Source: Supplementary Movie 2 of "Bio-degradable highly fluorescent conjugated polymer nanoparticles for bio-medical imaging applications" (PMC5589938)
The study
The authors make fluorescent particles from fully conjugated polymers, some with imidazole units in the backbone, and test how the particles respond to reactive oxygen species such as hydrogen peroxide, in water and inside activated macrophages.

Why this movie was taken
It is the control for a matching film of imidazole-containing particles (P1). The particles here are P2, with the same methoxy-thiophene unit but a benzene unit in place of imidazole. There are no cells; particles sit in aqueous hydrogen peroxide (3 M in the methods) in a well of a 96-well plate. Particles adhering to the bottom are imaged because free ones show Brownian motion. Left: bright-field. Right: confocal fluorescence of the same field (red, the polymer's own emission, excited at 561 nm; no added dye). Scale bars 10 µm. No clock is printed, and the frame interval and duration are not stated for this movie.

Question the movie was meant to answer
What happens, if anything, to the shape, number and fluorescence of these particles and their aggregates during exposure to hydrogen peroxide?

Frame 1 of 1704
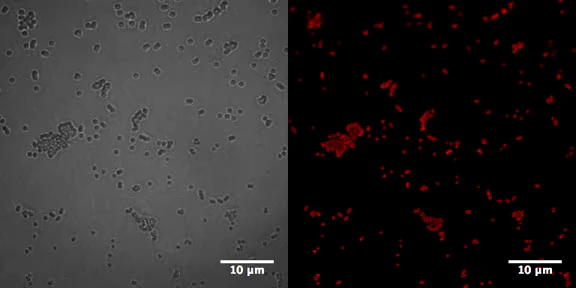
The system is a set of solid polymer particles in peroxide, with no cells. In each P2 particle, methoxy-thiophene and benzene units alternate along packed chains whose shared π-electrons absorb at 561 nm and re-emit, so the fluorescence reports polymer that is still conjugated. Hydrogen peroxide, a stable oxidant that activated macrophages also make, could attack the backbone. Oxidation that interrupts conjugation would dim a particle, while cutting chains into soluble fragments would shrink or erode it. P2 lacks the imidazole of P1, so the film asks whether that ring is the vulnerable site. If it is, P2 should last; loss here would point to another site of attack, photobleaching or detachment from the well.

At this first frame the particles look intact and emissive. Round bodies roughly 1 µm across sit singly, in pairs, in short chains and in rafts of dozens, the largest about 10 µm long, and nearly every bright-field body has a fluorescent counterpart. Particles probably clump because their hydrophobic surfaces attract. The big rafts emit less in their interiors than at their edges, perhaps from self-quenching or from particles lying off the focal plane, so this is not evidence of damage. How long they had already been in peroxide is not stated; this frame is the baseline.

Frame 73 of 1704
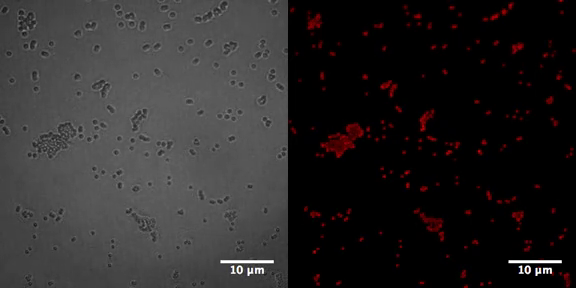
The P2 particles and their rafts show no lasting change in form over these 72 frames in peroxide. The same singles, pairs, chains and rafts sit in the same places with the same outlines, so the particles remain attached, and I see no erosion, swelling or break-up.

Lower particles lose about a third of their emission abruptly between frames 34 and 37, fade a little more, then jump back between frames 70 and 73 to about 95% of their starting level. Their bright-field contrast softens and sharpens in step. Particles near the top do the reverse, brightening by about 8% and then settling back. A mirror response that is abrupt both ways fits a focal plane that tips across the field and is then reset, not chemistry: oxidation or bleaching should dim both sides and should not reverse. Most of the emitting backbone must therefore have persisted throughout.

That fits the idea that a P2 chain without imidazole resists peroxide. With the elapsed time unknown, though, too little time may have passed, and the last few percent not regained could be focus or a small real loss.

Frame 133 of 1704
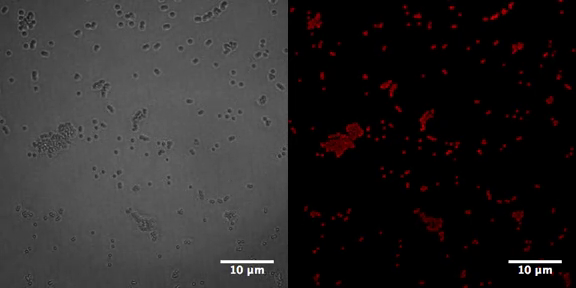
The P2 particles again come through without visible chemical change: singles, chains and rafts all keep their positions and outlines, and none is lost, shrunken or fragmented. Lower particles hold their emission to frame 103, drop by about 15% within three frames, then fade slightly further to frame 133, while their bright-field bodies pale and blur. Particles near the top brighten by about 7% in the same step, so a second tipping of the focal plane is the likeliest cause.

The opposite responses themselves argue against oxidation. Peroxide at this concentration is in vast excess and diffuses across tens of micrometres within seconds, so identical particles should be attacked at similar rates everywhere in the field, and none should brighten. Bleaching by a scanned laser should also be fairly even. A small uniform loss could still lie beneath the focal change, and whether the lower particles recover their emission, as before, will be the better test.

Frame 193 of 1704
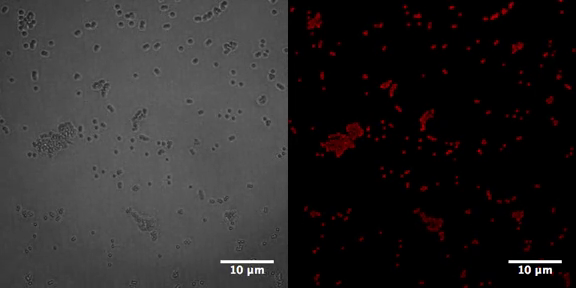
The P2 particles keep their form through this interval. Singles, chains and rafts keep their places and outlines, and I see no particle lost, eroded or split from its neighbours.

The test set in the last note comes out for focus. Lower particles regain emission and dark bright-field outlines between frames 139 and 142, hold both to frame 175, then lose them again within three frames, while particles near the top dim and brighten the opposite way. Broken conjugation would not be restored within frames, so the polymer in the lower particles must still be largely intact. The steps are now evenly spaced, about 35 frames apart, which points to the way the film was acquired and not to the particles.

Recovery is not quite complete. While well focused, the lower particles and large raft emit a few percent less than in the good stretch after frame 73. Slow bleaching or oxidation of a few conjugated segments could cause this, as could slightly poorer focus.

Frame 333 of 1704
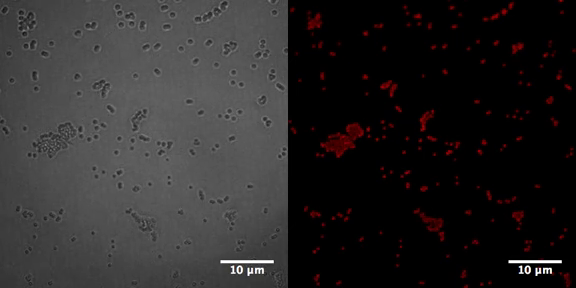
The P2 particles still show no sign of being taken apart by peroxide. Singles, pairs, chains and rafts keep their positions and outlines, and between frames 208 and 211 the lower rafts sharpen in bright-field until their separate particles can be made out again. Their earlier paleness therefore came from focus and not from polymer dissolving away, because eroded particles would not regain their edges.

Fluorescence of the lower particles rises by about a fifth with that sharpening, and they finish about 10% brighter than at frame 193. After the step, however, emission sinks gently in every part of the field, by about 5% in the lower particles and 10% near the top. Unlike the focal steps, this loss is gradual and shared by both sides. It probably reflects photobleaching or slow oxidation of some conjugated segments, either of which could spare particle size. Most of the backbone evidently remains conjugated, since every raft and single particle I can follow still emits.

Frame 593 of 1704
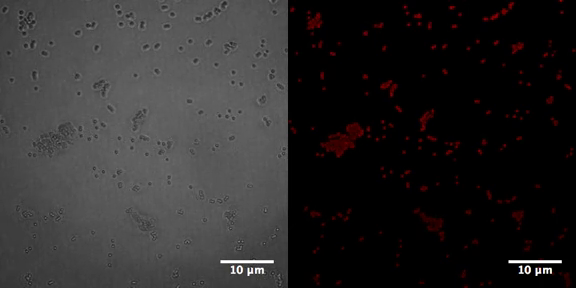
The P2 particles remain whole in peroxide but emit progressively less. Singles, chains and rafts keep their positions and outlines, and I can identify no particle that has been lost or broken up. Between about frames 352 and 556, with only minor focal changes, emission falls slowly by roughly a tenth in the large raft and near the top, and by several percent in the lower particles. Because both sides of the field decline together while bright-field contrast holds or improves, defocus explains this poorly; slow bleaching or oxidation of part of the backbone is more likely.

Between frames 559 and 562 the lower particles lose a further fifth of their emission at once and stay low, while particles near the top brighten slightly. Over the same frames the lower bodies turn from dark discs into pale-centred rings in bright-field. These rings are not hollowed particles: solid, refractive spheres reverse contrast in this way as they pass through focus, and the fluorescence shows no matching loss at their centres. This abrupt, one-sided loss fits another focal step better than oxidation in a well-mixed peroxide solution.

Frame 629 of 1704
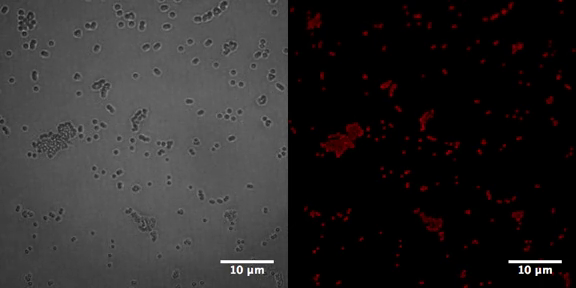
The P2 particles are still intact, and the lower ones now show that their recent abrupt dimming was not chemical. Between frames 595 and 598 their emission jumps back by about half, faint singles and short chains reappear at their old positions, and it then holds nearly level to frame 629, while particles near the top dim by several percent. Polymer whose conjugation had been broken by peroxide, or bleached by the laser, would not recover within three frames, so the emitting backbone must have persisted while out of focus.

The bright-field change supports this. The pale-centred rings return to dark discs in the same step, and the separate particles of the large raft become distinct, as expected of solid spheres coming back into focus. No particle is visibly lost, eroded or detached.

Recovery is to a lower level than at the start, however. With bright-field focus about as good as at frame 1, rafts and singles across the field emit roughly a fifth to a quarter less. P2 therefore resists break-up, but part of its fluorescence seems really to have gone, to bleaching or to oxidation of some segments.

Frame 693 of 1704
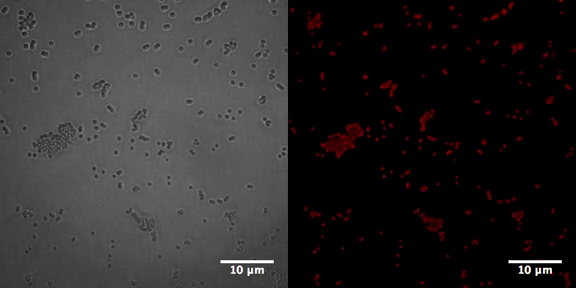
The P2 particles pass through another reversible dimming and stay whole. Between frames 628 and 631 the lower rafts and singles lose emission and become pale-centred rings in bright-field. They stay that way to frame 664, then by frame 667 return to dark, distinct bodies and regain most of their fluorescence, which holds to the current frame. Particles near the top brighten slightly as the lower ones dim. This repeats the focal steps seen around frame 593, again about 35 frames apart, so neither the dimming nor the recovery reports a change in the polymer.

Every raft, chain and single I can follow keeps its place and outline, so peroxide has neither visibly eroded the polymer nor loosened the contacts holding particles together. The large raft returns to about its frame 629 emission. The lower particles end a little dimmer, but their bright-field contrast has not fully returned either, so incomplete refocusing is enough to explain it. Most of the P2 backbone evidently remains conjugated.

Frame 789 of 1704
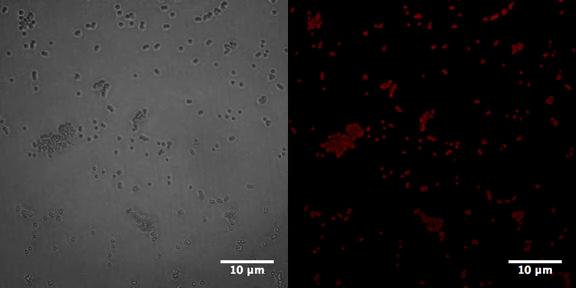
The P2 particles remain intact in peroxide through one more reversible dimming and the start of another. Singles, chains and rafts keep their positions and outlines, and I see no particle lost, shrunken or detached. The lower and middle particles dim from about frame 703, recover between frames 733 and 736, hold to frame 769, then drop again by frame 772. Their bright-field bodies pale into rings as emission falls and darken again as it returns, while particles near the top change by a few percent in the opposite sense. The changes are abrupt and keep their spacing of about 35 frames, so they look like focal resets during acquisition.

The useful comparison is therefore between well-focused moments. At frame 753 the large raft emits almost as strongly as at frame 693, but particles near the top are about 6% dimmer at equal bright-field contrast. A slow loss of emission thus probably continues under the focal steps, from bleaching or partial oxidation, without any change in particle form.

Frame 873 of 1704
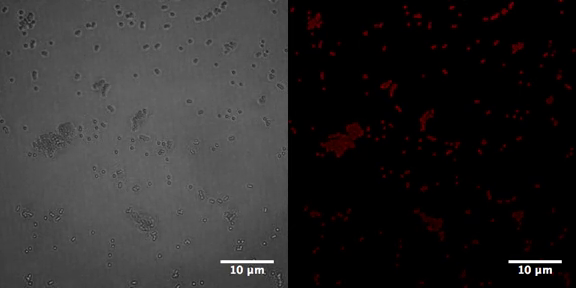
The P2 particles remain intact in peroxide, with one more reversible dimming cycle and no visible break-up. The lower and middle particles regain emission and dark bright-field outlines between frames 805 and 808, hold them to frame 838, then lose much of both by frame 841 and fade slightly further to the current frame. Particles near the top show no such step down, only a slow decline of a few percent. The defocus now turns some mid-field particles into pale-centred rings as well, so the large raft's weaker emission here is not evidence of oxidation.

The drop is as abrupt as the recovery, and both are complete within about three frames, which fits focus being shifted in both directions and not a chemical reaction.

At the well-focused moments, the rafts keep their edges and the singles and chains their places, and emission is close to that of the last good stretch. Peroxide has therefore not visibly dissolved the polymer or weakened particle contacts, and most of the backbone stays conjugated without imidazole.

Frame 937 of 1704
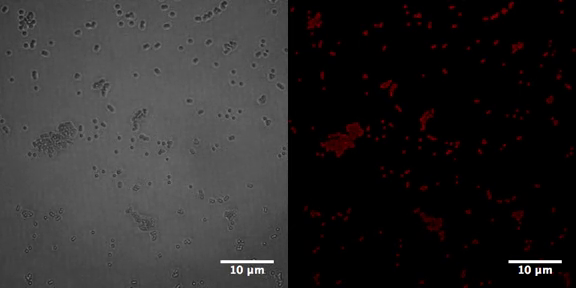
The P2 particles come through another reversible dimming cycle whole, still with no visible break-up by peroxide. Between frames 874 and 877 the lower and middle particles regain emission and dark bright-field outlines, including the faint lower singles. They hold this to frame 910, drop by about a quarter by frame 913, then stay nearly level to frame 937 with pale outlines. Particles near the top slowly dim during the bright stretch and brighten by about 8% at the drop, the reverse of the lower ones. The polymer that seemed lost at frame 873 was therefore still conjugated and emitting, merely out of focus.

Both changes again take about three frames and are about 35 frames apart, as in the earlier cycles.

Around frames 884 to 894 the large raft keeps its lobed outline and the singles and chains their places. Past halfway through the film, P2 shows no erosion or break-up, consistent with a backbone without imidazole resisting peroxide. Even so, in good focus the raft emits about a quarter less than at frame 1, so some emitting polymer has probably been bleached or oxidised in place.

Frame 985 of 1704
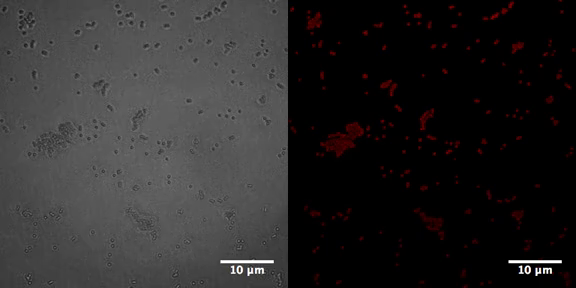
The P2 particles stay whole in peroxide through another reversible dimming cycle. Lower and middle particles regain emission and dark bright-field outlines by frame 946 and hold them to frame 979. They then lose much of both by frame 982, where the lowest singles are again pale-centred rings, while particles near the top dim gently in the bright stretch and brighten at the drop. The polymer that had faded by frame 937 was therefore still conjugated, and the new drop most likely reports focus again. Both changes are complete within about three frames; focus here shifts in steps.

The near-level emission between the two steps is the better evidence on chemistry. Over those 33 frames the large raft keeps its lobed outline and the singles and chains their places, without visible erosion or detachment, and total emission barely changes. A slow decline is too small to see over so short a stretch, yet in similar focus the large raft and the lower particles emit about 30% less than at frame 1.

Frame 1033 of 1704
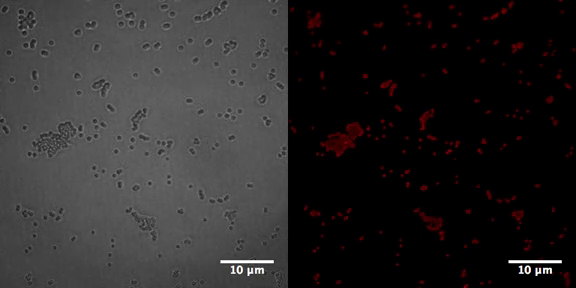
The P2 particles remain whole in peroxide, and the polymer that looked weakest at frame 985 proves to be still emitting. Lower and middle particles stay dim, fading a little further to frame 1009, then regain emission between frames 1015 and 1018 and rise slightly to the current frame. Bright-field bodies change in the same step from pale rings to dark discs, and the large raft resolves into separate spheres, so the particles in it have not fused, swollen or eroded.

Particles near the top again do the opposite, becoming slightly dimmer by the current frame while their bright-field halos strengthen. This suggests the focal plane tipped toward the lower particles at the expense of the upper ones; peroxide attack would not brighten one group while dimming the other.

Most of the P2 backbone evidently remains conjugated without imidazole. In this good focus, however, particles throughout the field emit about a third less than at frame 1, at unchanged size, so a slow loss within intact particles, by bleaching or partial oxidation, is likely.

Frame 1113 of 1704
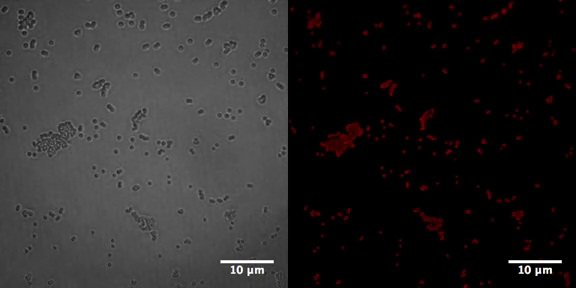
The P2 particles stay whole through another reversible dimming, and this interval begins and ends in similar focus, which makes its two ends a fair comparison. Between frames 1048 and 1051 the lower and middle particles lose emission and their bright-field bodies pale, the lowest into rings. They fade slightly more to frame 1084, then recover both emission and dark outlines by frame 1087, while particles near the top brighten a few percent during the dip. The polymer was therefore still conjugated while it looked faint.

Comparing frame 1113 with frame 1033, the large raft keeps its lobed outline and resolvable spheres, the lower raft its shape, and the small chains and singles their places. Peroxide has visibly neither eroded the polymer nor loosened the contacts between particles. All groups end about 1 to 3% dimmer. That alone is within what focus can do, but it has the same sense everywhere and continues the slow loss since frame 1, which fits slight bleaching or oxidation.

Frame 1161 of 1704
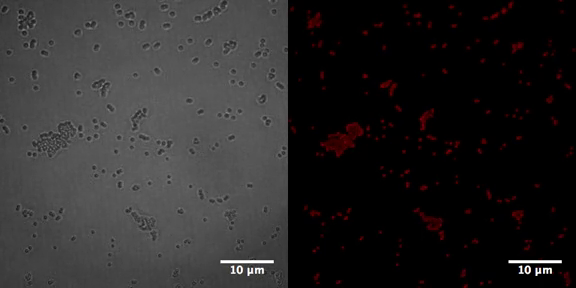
The P2 particles stay whole and emissive in peroxide through one more reversible dimming cycle. Lower and middle particles hold their emission to frame 1120, lose about a quarter of it in the lowest group by frame 1123 as their bright-field bodies pale, fade slightly further to frame 1153, then regain both emission and dark outlines by frame 1156. Particles near the top brighten slightly in between. Broken conjugation would not repair itself within three frames, so this again reports focus.

The two ends are once more in similar focus. At frame 1161 the large and lower rafts emit about as strongly as at frame 1113, with the same outlines, and the chains and singles keep their places. Peroxide causes no visible erosion, fusion or detachment, as expected if a backbone without imidazole resists it. The slow decline seen over longer stretches is only about 1% across these 48 frames, too little to separate from focus.

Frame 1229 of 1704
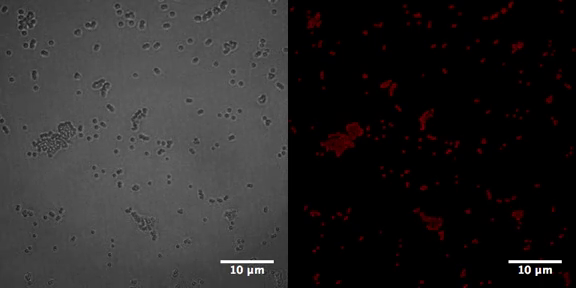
The P2 particles stay whole in peroxide through another reversible dimming cycle. Lower and middle particles hold their emission to frame 1189, lose much of it by frame 1192 as their bright-field bodies pale, the lowest into rings, and stay dim to frame 1222. By frame 1228 emission and dark outlines are back together, while particles near the top change the opposite way by a few percent, so this again reports focus.

The particles remained in peroxide throughout the dim phase, yet the large and lower rafts return to within about 5% of their frame 1161 brightness, with the same outlines, and the chains and singles keep their places. Contacts between particles therefore hold, and no large loss of conjugated polymer occurred while the particles were out of focus; the small shortfall could be focus, bleaching or oxidation.

The large raft's interior looks grainier when dim and its brighter rim fades into it, and both reverse on recovery. This favours focal position over self-quenching, the two options I left open at frame 1, as at least part of its weaker interior emission.

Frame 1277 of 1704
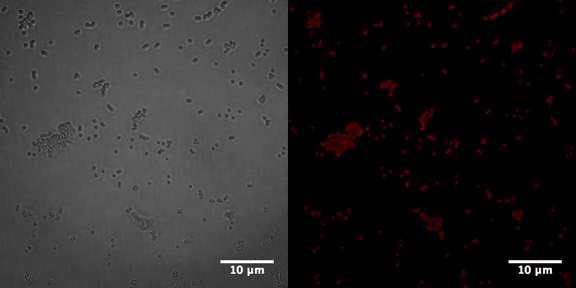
The P2 particles remain whole and emissive in peroxide, and only a small focal step interrupts these 48 frames. Every group I can follow keeps its place and outline.

Emission stays level to frame 1258. Within the next three frames the lower particles dim by nearly a tenth and the large raft by slightly less, while particles near the top brighten a little; by frame 1277 the lower ones are about 13% below frame 1229. Their bright-field bodies pale in the same step, and the lowest become pale-centred rings. Those bodies still emit strongly, so the paling is not polymer dissolving or particles hollowing out. A focal shift smaller than the earlier ones explains both signals: contrast from refraction reverses readily, while a particle about 1 µm across only partly leaves the confocal section.

The level emission before the step adds to the case that P2's conjugated backbone persists without imidazole over short stretches, though it does not rule out the slow decline seen since frame 1.

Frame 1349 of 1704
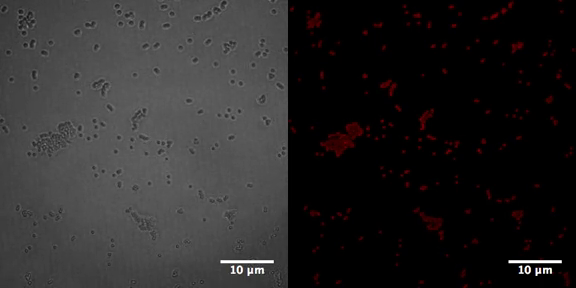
The P2 particles stay whole and emissive in peroxide, and the lower ones now confirm that their paling at frame 1277 was optical. Between frames 1294 and 1297 the pale-centred bodies of the lower raft and its neighbouring chains turn dark and distinct again. They stay so to frame 1330, then pale within three frames. Hollowed or dissolving polymer would not regain solid outlines, so this is a small focal shift.

Emission from the lower particles follows, rising and then falling by about a tenth, while particles near the top change the opposite way and the large raft varies by only a few percent. The pattern of the earlier, larger cycles is thus repeated in miniature, and no separate loss of conjugated polymer accompanies the paling. While in focus, the large raft shows its separate spheres in the same lobed outline, and I see no group lose members or shift position. Peroxide has thus visibly neither eroded particles nor loosened their contacts, as expected if a backbone without imidazole resists it.

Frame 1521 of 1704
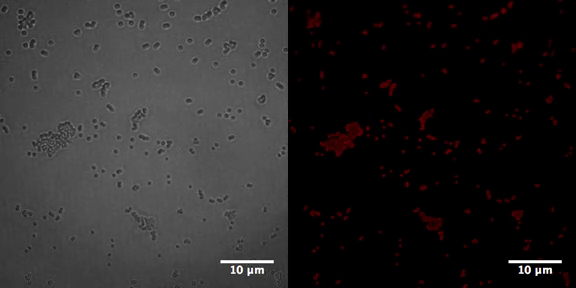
The P2 particles remain whole in peroxide, but their emission keeps sinking slowly across these 172 frames. The lower raft and its neighbouring chains, pale-centred at frame 1349, darken by about frame 1366 and stay distinct to frame 1521, so their paleness was again focal. In that long, steady stretch emission falls by roughly 5% over the field, the large raft least. Its lobed outline persists, and the pairs, chains and singles I can follow keep their places.

Persistence this late argues against peroxide steadily dissolving P2 or loosening particle contacts. Single particles now emit only a little over half of their frame 1 level. If a dark, fully oxidised outer shell caused that, it would need to be about 70 to 80 nm thick and would narrow the emitting bodies by about 15%, whereas their apparent width has changed by less than 5%. The loss therefore probably lies throughout each particle, as scattered damaged segments, from laser bleaching, oxidation or both; a thin oxidised skin could exist as well. Nor does this film itself prove the peroxide is active: attributing P2's survival to the missing imidazole depends on P1 reacting under matched conditions.

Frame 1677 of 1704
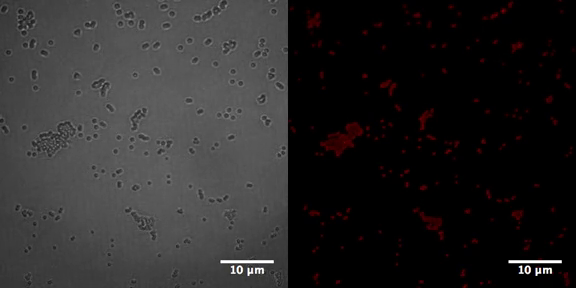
The P2 particles stay whole and emissive in peroxide through two more reversible dimmings. Lower and middle particles lose emission and bright-field contrast by frame 1543 and regain both by about frame 1579, then dip more deeply between frames 1609 and 1648 and hold their recovered state to the current frame. Particles near the top move the opposite way. Polymer with broken conjugation would not recover like this, so focus again explains the dips.

With focus restored, the large raft keeps its lobed outline and resolvable spheres, and the lower raft, chains and singles keep their places and widths. Peroxide has therefore not visibly dissolved the polymer or loosened particle contacts, even this near the film's end.

The slow loss is now plain. In good focus, single particles emit a little over half of what they did at frame 1 and the large raft about 60%. The raft has lost nearly half at its rim but only about a third inside, so its once brighter rim no longer stands out. Particles more exposed to solution thus appear to lose more, which fits oxidation by peroxide or bleaching that needs oxygen, though part of the rim change could be focal.

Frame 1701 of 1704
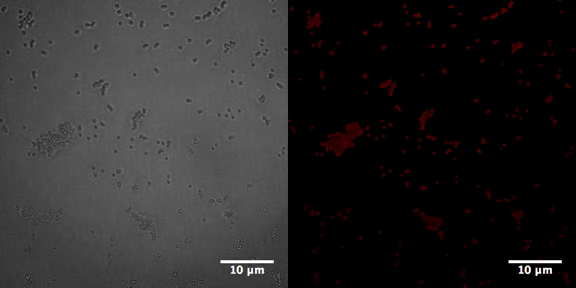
The P2 particles reach the end of the film whole and still emitting, with no visible sign that peroxide has broken them down. Between frames 1678 and 1681 the lower particles lose about 30% of their emission and turn into pale-centred rings in bright-field, then stay nearly level to frame 1701, while particles near the top brighten by about a tenth. The large raft keeps most of its emission and its lobed outline, and the chains and singles keep their places. Oxidation should not strike one side of the field within three frames, spare the other and then stop, so this is most likely another focal step, though recovery is not seen this time.

Frame 1677 is therefore the better late endpoint. Across the film, P2 shows no visible erosion, fusion or release of particles, yet its in-focus emission has fallen by 40 to 45%. P2 thus resists disintegration but is not unchanged: laser bleaching, or oxidation that damages some segments without freeing chains, has probably dimmed intact particles. That fits imidazole being the site whose attack takes P1 apart, but this control alone cannot show it.

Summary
P2 particles are solid bodies somewhat under 1 µm to about 1 µm across, made of packed methoxy-thiophene and benzene chains whose conjugated electrons give the fluorescence. Peroxide that broke conjugation would dim them, and cutting chains into soluble fragments would erode them. From frame 1 to frame 1677 (no clock), all 145 separate emitting objects followed from frame 1 were still present, and single particles kept their width to within about 5%.

Two kinds of fluorescence change overlap. Lower and middle particles dim and recover in abrupt steps about 35 frames apart, for example at frames 595 to 598, 1015 to 1018 and 1645 to 1648, while particles near the top mostly change the opposite way and bright-field contrast follows. This is most likely a focal plane tipping across the field. The film ends in one such dim phase.

Beneath the steps, emission falls slowly everywhere. Compared in good focus with frame 1, it is down about a fifth to a quarter by frame 629, a third by frame 1033 and 40 to 45% by frame 1677. Slow bleaching or partial oxidation could cause this; the particles stay whole.

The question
For shape, number and aggregation the answer is clear: P2 particles show no visible erosion, fusion, loss or break-up in peroxide. The companion film of P1 looks quite different. There, fluorescent area shrinks to about a third by frame 201, dark bodies and fluorescence vanish together, and no emitting object remains by frame 1001. The peroxide can therefore destroy imidazole-containing particles, if conditions and frame intervals match.

For fluorescence, P2 is not unchanged: it persists, at a little over half its starting level. This film cannot separate bleaching from oxidation, or exclude a slow fall in laser output. A related study supports the role of imidazole: peroxide cut an imidazole-containing conjugated polymer into short pieces and quenched it, while an analogue without imidazole kept its length and fluorescence (PMC8811814). Without an elapsed time, no lifetime can be given.

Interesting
First, particles lose almost half their emission at constant width. A dark outer shell causing that would narrow the emitting bodies by about 15%, so damage is probably scattered through each particle. In another thiophene polymer, light and oxygen together destroy conjugation (PMC13716019), so the laser is a serious suspect. I am confident of the decline and unsure of its cause. Imaging P2 in water and in peroxide at matched laser doses, with an unilluminated field, would separate them.

Second, the large raft's rim loses about 48% of its emission and its interior about 34%, while isolated particles resemble the rim. Exposure to peroxide or oxygen may set the rate; in the thiophene polymer, more accessible surface speeded photo-oxidation (PMC13716019). A shift in the confocal plane could contribute. My confidence is moderate in the pattern and low in the cause. Repeated z-stacks, and spectroscopy for oxidised sulfur, would test it.

Third, pairs, chains and rafts persist in peroxide, so their contacts resist visible loosening. Hydrophobic attraction, fusion during synthesis or adhesion to the well could hold them. I am confident of the persistence, not its cause. Electron microscopy and detergent washing would help; clump size could also affect macrophage uptake, testable with size-sorted particles.

